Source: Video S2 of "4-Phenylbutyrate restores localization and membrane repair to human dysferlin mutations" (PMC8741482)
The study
The authors test how patient missense mutations in dysferlin, a muscle membrane protein, affect its localization and function, and whether small molecules change this.

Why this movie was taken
It is part of setting up a membrane-wounding assay in cultured myotubes. GREG cells are a dysferlin-deficient mouse myoblast line; here they were transfected with human wild-type dysferlin plus DsRed, sorted for DsRed, and cultured for 48 h in differentiation medium to form myotubes. Green is FM1-43, a membrane-impermeant dye in the bath, with 1 mM calcium. DsRed is not shown. A 405 nm laser irradiated a region of the plasma membrane for 5-10 s; the white arrow presumably marks that site. Single-panel confocal movie at room temperature; imaging begins before wounding, 1.1 s per frame, about 3 min. No scale bar or printed clock.

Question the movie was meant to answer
After a laser wound to the membrane, does FM1-43 signal inside the myotube change, where, and how does it develop over time?

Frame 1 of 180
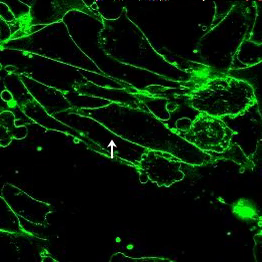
The targeted myotube is still intact: its plasma membrane keeps FM1-43 out. This dye glows when it inserts into lipid but cannot cross a bilayer, so it outlines the long, tapered muscle cells while the cytoplasm of the cell beside the arrow stays dark, despite its abundant internal membranes. Some neighbours contain puncta, probably dye taken up by endocytosis. The culture is not uniformly healthy. Several cells are rounded or carry membrane blebs, including one just below the target, and a compact body far from the arrow is filled with signal, probably a dead or already leaky cell.

The laser will presumably open the membrane at the arrow tip. Through such a hole, calcium enters along with FM1-43, and the dye lights up internal membranes until the gap closes. In other work on muscle, calcium entry drives vesicles and membrane to the wound, and dysferlin, a calcium- and lipid-binding C2-domain protein, supports that resealing. These GREG cells lack their own working dysferlin and, if the file order holds, carry the human wild-type protein. Internal signal that stays local and levels off would fit resealing; a continuing rise and spread would suggest a persistent leak. DsRed is not displayed, so this frame cannot confirm dysferlin expression in the target.

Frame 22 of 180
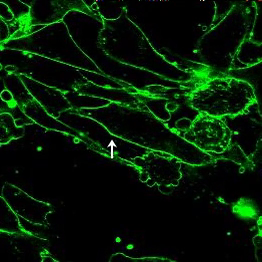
The target myotube probably receives its laser wound in this interval and begins to let in FM1-43. Between about 10 and 11 s, blebs in well-separated cells and the target's membrane at the arrow all change in a single frame step, far more than in the steps around it. The simplest reading is that imaging paused for the 5-10 s laser pulse; true elapsed times would then run a few seconds longer from here on. From about 18 s a very faint haze appears in the cytoplasm just inside the arrow, while the rest of the cell stays dark. Over the same seconds the membrane at the arrow starts to bow outward. Dye appearing only at the target site fits a small breach reaching nearby internal membranes, although the plasma membrane still looks continuous and no bright flare forms.

The rounded cell beside the target was already blebbing before the presumed pulse. Across it, new lobes appear on its lower edge and on the side nearest the arrow, while a large lobe on its far side shrinks. The multilobed cell at the culture's far edge also changes shape. Such cycling usually reflects cortical actomyosin pressure lifting membrane off a weakened cortex, which then reassembles and pulls it back. The blebs' dark interiors show that their membrane still holds out the dye.

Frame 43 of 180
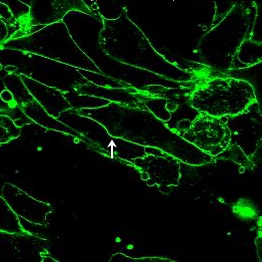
The target myotube keeps taking in FM1-43 beside the arrow. By about 46 s the haze in the cytoplasm just inside the arrow is weak but well above its starting level and has risen steadily since about 18 s; a fainter trace has begun to reach farther along the cell. This is probably dye binding internal membranes after entering near the laser site. The rise is slow and there is no bright local flare, so a large breach is unlikely, and nothing yet shows it being closed.

The membrane at the arrow has bowed farther outward into a sharp corner, and this movement stops by about 45 s. Bend and dye appear together at the target site, which makes ordinary edge movement less likely. Laser damage to the cortex, letting internal pressure push the membrane out, is plausible, but tension or adhesion changes could do the same.

The rounded neighbour keeps blebbing. Late in the interval it inflates a new dark lobe within several seconds, flattened along the target's membrane, while lobes on its far side have been drawn in. Fast swelling and slower withdrawal fit pressure-driven membrane detachment followed by cortex reassembly, and the lobe still excludes dye.

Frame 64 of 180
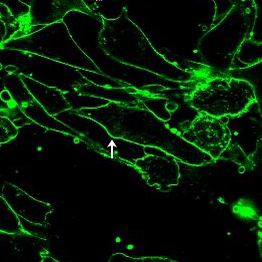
The target myotube is still taking in FM1-43 at an unchanged pace, and the stain is reaching farther from the wound. By about 69 s the signal is strongest in the cytoplasm just inside the arrow, falls off several-fold within a short distance, and extends weakly along the cell. It surrounds a darker oval that may be a nucleus, which has little membrane inside for the dye to stain. A gradient centred on the arrow, rising there first and later with distance, fits dye entering at the laser site and being captured by successive internal membranes. Neighbouring myotubes do not brighten, so a general rise in dye or detection is unlikely. There is no bright plug at the arrow, and the plasma membrane there looks continuous, its outward corner no deeper than before. A small leak fits best; with the signal still climbing, resealing is not shown.

The rounded neighbour has pulled in most of the blebs along its outer and lower edge, leaving a smoother outline, probably as cortical actin reassembled beneath them. The lobe pressed against the target persists and still excludes dye.

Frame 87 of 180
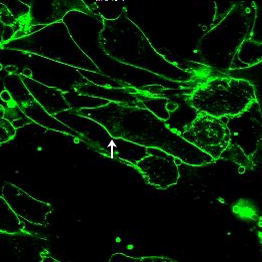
The target myotube is still slowly gaining FM1-43 on its internal membranes. By about 95 s the grainy signal is modestly stronger, most clearly in the cytoplasm between the arrow and the dark oval, which now stands out better and is more convincingly a nucleus. The granular texture around it would suit dye binding ER and other perinuclear membranes. A gradient favouring the arrow side hints at entry there, but organelles may simply be denser in that region. The plasma membrane remains continuous with no bright plug or flare, so a small leak still fits best, and there is no plateau yet to indicate resealing.

Blebbing has shifted among cells. The rounded neighbour is smoother still along its outer edge, probably from cortex reassembly, yet a small dark lobe swells late where it meets the target. A slender cell far from the arrow inflates a round bleb within a few seconds, around 80 s, which then persists. Its distance from the arrow suggests general stress in the culture more than a direct response to the wound.

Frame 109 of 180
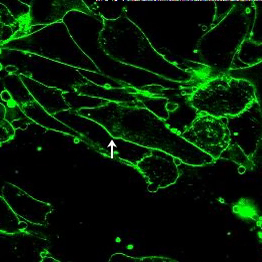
The target myotube continues to gain FM1-43 on its internal membranes, with no sign of a plateau. By about 119 s the grainy staining around the dark nucleus is clearer than at 95 s, still strongest beside the arrow, and the dimmer cytoplasm farther along is gaining as well. Close to the arrow the climb is somewhat slower than it was in the first minute. That slowing could mean that the breach is narrowing or that membranes near the entry site are filling with dye, and the movie cannot separate the two. The plasma membrane at the corner stays continuous and has not moved farther out, so a slow leak still fits and resealing is not shown.

Bleb turnover is clear. The rounded neighbour pushes a new dark lobe from its lower edge within a few seconds, by about 107 s, and holds it. On a slender cell far from the arrow, the round bleb that inflated around 80 s shrinks over some 15-20 s and is nearly gone. Slower withdrawal than inflation fits actomyosin rebuilding under the detached membrane; in models of blebbing, such a new cortex pulls the bleb back over one to two minutes (PMC4632591). These cells can therefore still restore their cortex.

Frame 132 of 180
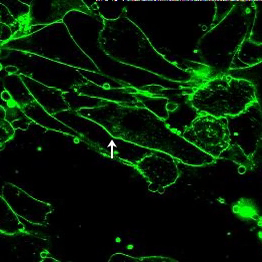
The target myotube is still slowly gaining FM1-43. By about 144 s the staining beside the arrow is roughly a tenth stronger than at 119 s, and parts of the cytoplasm farther along gain proportionally more, so the gradient around the dark nucleus is flattening slightly. This is the slowest interval near the arrow so far. A partly closed wound or filling of the nearby membranes would both slow the rise; a sealed wound would stop the net gain, and that has not happened. No bright focus has formed at the membrane corner, which stays continuous. Endocytosis could add some signal, but neighbours gain little, so it is unlikely to explain a rise centred on the arrow.

The rounded neighbour continues its bleb cycle. The small lobe where it meets the target has been drawn back in, while its lower lobe persists and a second small one swells beside it late in the interval. Retraction at one place and inflation at another suggest that its cortex is weak only locally and can still reassemble, with the new lobe still excluding dye.

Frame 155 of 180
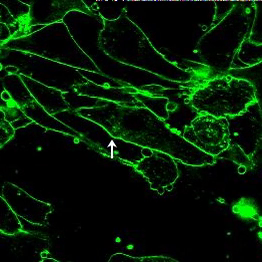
The target myotube keeps gaining FM1-43; the dye has not stopped entering. By about 169 s the grainy staining beside the arrow is again about a tenth stronger, and the cytoplasm farther along has gained at least as much in proportion. A few neighbours brighten slightly too, so a small part of this late gain may be general, but the larger part belongs to this cell. The bias toward the arrow side and the dark nucleus remain, and the membrane corner stays continuous. The simplest reading is a small leak that is restricted but not fully closed, perhaps with dye already inside also passing along internal membranes.

The rounded neighbour opens a new bleb on the side facing the target. It starts at about 153 s, inflates over roughly 8 s, then holds its size against the target's membrane, still dark inside. Meanwhile the larger lower lobe is drawn in and small lobes remain along that edge. Rapid filling followed by a halt fits cytoplasm pushing membrane off a weak patch of cortex until pressure and membrane tension balance. A large rounded cell farther away also puts out a small bleb late on, consistent with general stress rather than a response to the laser.

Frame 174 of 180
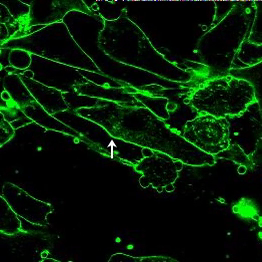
The target myotube continues to gain FM1-43, now more by spread than at the entry site. By about 190 s the staining beside the arrow is only slightly stronger than at 169 s, while the cytoplasm farther along gains by about a fifth, so the signal is evening out through the cell. Some neighbours also brighten slightly late on, so part of this may be general. The membrane corner is still continuous with no focus of dye. Slowing near the arrow would fit either a closing wound or local membranes approaching saturation, so resealing is possible but not demonstrated, and dysferlin's part remains unknown.

The main event is a large bleb on a slender myotube well away from the arrow. It appears between about 173 and 176 s, nears full size by 180 s, then grows only slowly. This suggests a burst of pressure-driven inflow after the membrane lifted off its cortex, slowing as pressure and membrane tension equalize. Its dark interior shows no leak. The flattened lobe beside it shrinks, and a small bleb emerges nearby from about 187 s.

The rounded neighbour also pushes out new lobes on both flanks, reversing its earlier smoothing. Blebbing is thus increasing in several cells late on, perhaps from cumulative imaging or culture stress.

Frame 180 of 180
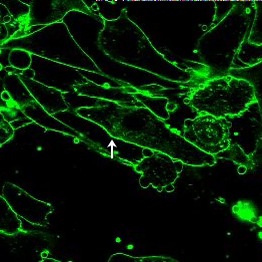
The target myotube's FM1-43 staining does not change measurably over these last seconds, and its dark nucleus and continuous membrane corner match 190 s. Six frames are too few to call this a plateau. Over the movie the cell went from dye-excluding, through faint entry at the arrow from about 18 s, to a grainy stain that climbed throughout while slowing near the arrow. That pattern fits a small wound at the laser site that stayed at least slightly leaky for most of the recording. Partial resealing, gradual filling of nearby membranes, or both could explain the slowing. Without a visible DsRed signal or a matched dysferlin-negative cell, none of it can be credited to dysferlin.

Blebbing keeps spreading in these last seconds. The puncta-filled round cell on the target's far side lifts thin membrane off its cortex on two flanks. The small bleb that emerged near the large one at about 187 s swells further, while the large one holds its size. Another small bleb appears in a distant cell. Their dark interiors indicate cortical weakening without detectable leakage, and the scatter still points to general stress.

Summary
Intact muscle cell membranes keep FM1-43 out, so the dye outlines cells and stains internal lipid only if it enters. In other work on muscle, calcium entering through a wound brings dysferlin to the injury, and dysferlin supports resealing (PMC7565960). Here the targeted myotube was dark inside at the start. The laser pulse probably fell at about 10-11 s, when cells across the field changed abruptly between two frames. From about 18 s a faint haze rose just inside the arrow while the membrane there bowed outward into a corner, which stopped deepening by about 45 s. The grainy stain then strengthened and spread along the cell around a dark, probable nucleus, always strongest on the arrow side. Near the arrow it reached half its final level by about 75 s and kept climbing more slowly until about 190 s; farther away it rose later and was still gaining near the end. The last six seconds were flat. The membrane looked continuous, with no bright flare. A small, slow leak at the laser site fits best. Neighbouring cells blebbed throughout, inflating and retracting dye-excluding lobes, and blebbing increased in several cells after about 173 s.

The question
Largely answered for this cell. FM1-43 signal did rise inside the targeted myotube: it appeared first just inside the arrow at about 18 s, stayed strongest there, and spread outward as a weak, graded stain. Its rate near the arrow fell by about half between the first minute and the last 45 s, but the signal did not level off before the final few seconds, which are too short to count. Slowing is compatible with partial resealing or with nearby membranes filling with dye; complete resealing is not shown. In the preceding video of the same assay (probably untransfected cells) a bright flare formed at the arrow within seconds and filled much of the cell, so entry here was far weaker. In published work, wild-type myotubes likewise took up about 90% less dye than dysferlin-deficient ones by 150 s (PMC7470338). With one cell per video, possibly different wound sizes and detector settings, uncertain file order and hidden DsRed, the weak entry cannot be attributed to dysferlin.

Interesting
1. The target's membrane bowed outward at the arrow at the same time as dye began to appear there, and the corner persisted. Laser damage to the cortex may have let pressure or tension reshape the edge. Confidence is high for the bend and its timing, low for the cause. Imaging F-actin with a live probe, with and without the laser, would test it.

2. Blebs on neighbours filled within seconds, sometimes retracted more slowly, and excluded dye, suggesting local cortical failure with an intact bilayer. Confidence is high for the blebbing and moderate for the mechanism. Myosin II inhibition and a cortical actin marker would test it. Unirradiated fields, varied light dose and dysferlin-negative cells would separate imaging stress, culture stress and genotype.

3. The target's staining began beside the arrow and appeared later with distance, around a dark, probable nucleus. This favours entry at the laser site, although denser ER there could steepen the gradient and very dim early signal farther away could be lost at the display floor. Confidence is moderate. An ER marker, z-stacks and wounding the opposite side would test it.

